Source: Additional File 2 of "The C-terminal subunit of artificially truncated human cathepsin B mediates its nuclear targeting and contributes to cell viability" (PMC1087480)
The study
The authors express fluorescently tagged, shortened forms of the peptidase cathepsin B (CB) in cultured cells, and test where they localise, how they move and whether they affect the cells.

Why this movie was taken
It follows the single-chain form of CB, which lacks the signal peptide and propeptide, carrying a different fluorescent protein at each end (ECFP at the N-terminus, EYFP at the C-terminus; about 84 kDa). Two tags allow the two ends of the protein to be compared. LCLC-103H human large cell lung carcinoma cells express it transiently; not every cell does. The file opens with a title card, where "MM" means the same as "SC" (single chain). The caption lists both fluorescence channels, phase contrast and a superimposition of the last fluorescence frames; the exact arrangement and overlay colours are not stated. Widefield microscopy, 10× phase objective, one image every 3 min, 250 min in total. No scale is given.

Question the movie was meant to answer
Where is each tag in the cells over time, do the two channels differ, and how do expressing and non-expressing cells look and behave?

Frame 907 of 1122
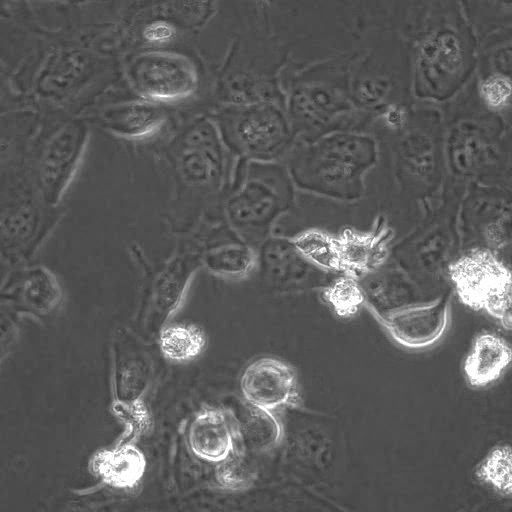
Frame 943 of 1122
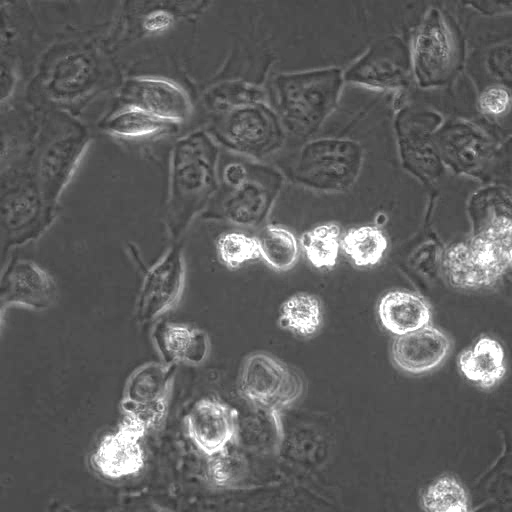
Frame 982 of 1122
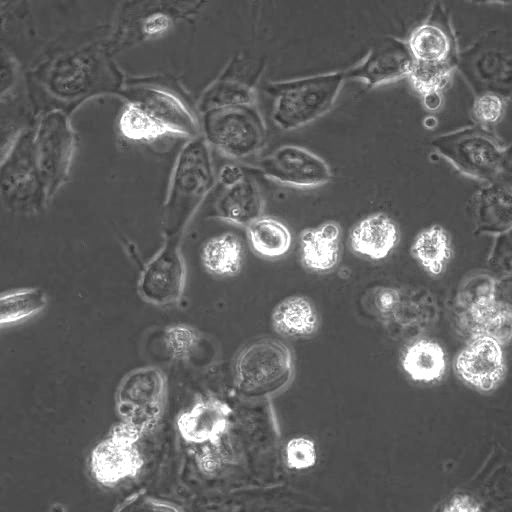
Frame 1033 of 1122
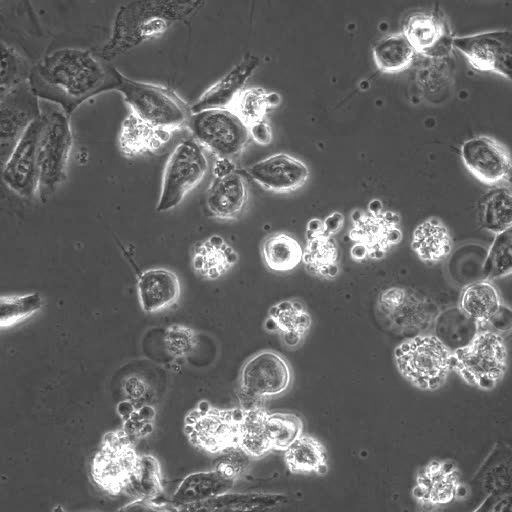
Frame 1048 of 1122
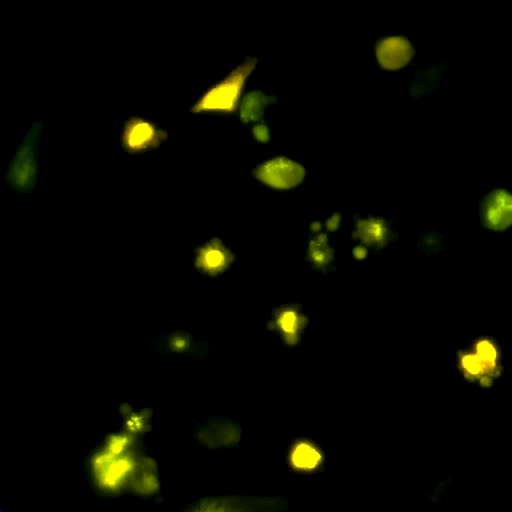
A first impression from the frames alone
An unlabelled cell rounds smoothly and stays smooth among labelled cells that bleb. The frames show a row of rounded cells in which those carrying label (centre cell, dim pair, and probably the faint cell at the row's end) are covered in blebs. The smooth, ring-like cell between them has no visible label in the matching fluorescence and keeps a smooth outline to the end. It probably shares light dose, medium and lost neighbours with them. This suggests that rounding is a general stress response, while prompt blebbing is the part tied to truncated CB. At least one unlabelled refractile cell elsewhere does bleb and one labelled cell near the top rounds smoothly, so the rule is imperfect.

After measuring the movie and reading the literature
Unlabelled cells also round up and bleb
One cell with no visible label really does stay round and smooth for about an hour and a half among blebbing labelled cells, but 4 of 6 rounded cells with no visible label that could be timed in the same film bleb, roughen or burst, so this cell does not show that blebbing depends on the truncated cathepsin.

First, what is missing: the claim needs raw fluorescence, a tag-only or mock movie, varied light and longer follow-up. None exists, and the paper's one other movie has no comparable cells. The count that can be made speaks against the claim: 4 of 6 timed rounded cells with no displayed label bleb, roughen or burst.

The observation itself is real. One cell detaches from its flat shape at about 150 min and stays a smooth, bright ring until the film ends at 249 min. Its outline texture stays at 7-10 while labelled neighbours climb to 14-18. Both channels and the closing overlay read zero inside it. The channels are matched by a constant offset, and 84 images at 3 min agree with the stated 250 min. One correction: the neighbouring pair is strongly labelled, not dim; the cell at the row's end is faintly labelled.

The rule drawn from it fails. One cell without displayed label is a smooth ring for about 45 minutes, narrows, and is then covered in blebs. Another is round from the first image and turns rough at about 96 minutes. Two more become rough within about 6 minutes and one of these bursts. Conversely, a saturated labelled cell takes about 50 minutes to form clear protrusions, and a moderately labelled one stays smooth to the end. The smooth cell's wait is thus no longer than one already seen to end in roughening; that it would have blebbed is inference.

A tempo effect remains a lead. By eye, 7 of 9 labelled and 2 of 6 unlabelled cells blebbed within about 9 minutes (p=0.14); adding two later-viewed labelled cells gives 8 of 11 (p=0.16). Automatic delays shift with the threshold, and at the strictest one two labelled cells become slow.

'Unlabelled' means below a hard display cut-off. Hidden low expression could explain the exceptions, but the smooth cell carries the same doubt.

The caption already makes the claim, more strongly: only expressing cells die and bleb. Figures 4, 5, 6, 7 and 9 add no single-cell timing. The paper's cytometry, about 78% mortality against 18% for EGFP, supports toxicity on average; this film does not say what kills the unlabelled cells. That blebbing is a separable, regulated step is known (PMC8087448). What is left is a caution about this one field.

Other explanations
1. Label shortens the step from rounding to blebbing (about 20%). For: by eye, 7 of 9 labelled and 2 of 6 unlabelled cells blebbed within about 9 min. Against: p=0.14; adding later-viewed cells gives 8 of 11 against 2 of 6 (p=0.16), or 8 of 12 against 2 of 7 (p=0.17). Automatic delays depend on the threshold: at 11-12, L1, L4 and D1 are 0-12 min; at 13, L1 is 72 and L4 40 min.
2. The apparently unlabelled blebbing cells express below the display threshold (about 20%; not excluded). For: black clipping; D1 is invisible while flat. Against: B, U2 and 'low' read 0 when rounded, and U2 and B also in the overlay. It would save the caption's rule but leaves U1 equally uncertain.
3. U1 is mitotic or arrested in mitosis (about 15%, can overlap). For: smooth bright round cell; light can prolong mitosis (PMC10620154, abstract only). Against: no plate or division seen.
4. Display or registration artefact (<5%). Against: constant channel offsets and contours that sit on labelled cells.

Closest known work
PMC1087480 (source, opened: passages and figures 4-7, 9): nearest. Same film and the same label-to-blebbing claim. Left over: per-cell delays, and cells without displayed label that bleb.
PMC8087448 (opened, passages): in fibroblasts given an apoptotic stimulus, non-cleavable ROCK1 cells die without forceful contraction and blebbing, resembling necrosis; so blebbing is known to be a separately regulated step. Different cells and stimulus, no CB.
PMC8718804 (opened, passages): blue-light stress in PC3 cells read by motility; it says blebbing is not a sensitive readout of phototoxicity. It does not show this morphology.
PMC10778383 (abstract only): cells in one culture differ in proneness to bleb. PMC10620154 (abstract only): light prolongs mitosis.
In my searches I found no report of rounding-to-bleb delay with truncated CB.

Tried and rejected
Tests the claim needs and that could not be run: raw unclipped fluorescence, tag-only or mock movie, inactive CB, varied light, a second field, longer follow-up of U1. First ring-size tracking failed because the centre search jumped onto the ring; repeated with contrast-based centring. Reading the overlay for weaker label: no new information, because it has the same clipping; U1, U2, U4, U5 and B all 0. Automatic bleb delay by roughness threshold: U2 52-55, U3 108-120, L2 55-64 or not reached by the end, U1 not reached, U4 0 min at threshold 11 but not reached at 12-13 because its reading is intermediate; the absolute delays are therefore soft and B, 'low' and the pair were timed by eye only. U5 is out of focus and the dim cell at (210,430) overlaps a spread cell; both only in sensitivity counts. All cells were hand-picked and unblinded, and neighbours are not independent.

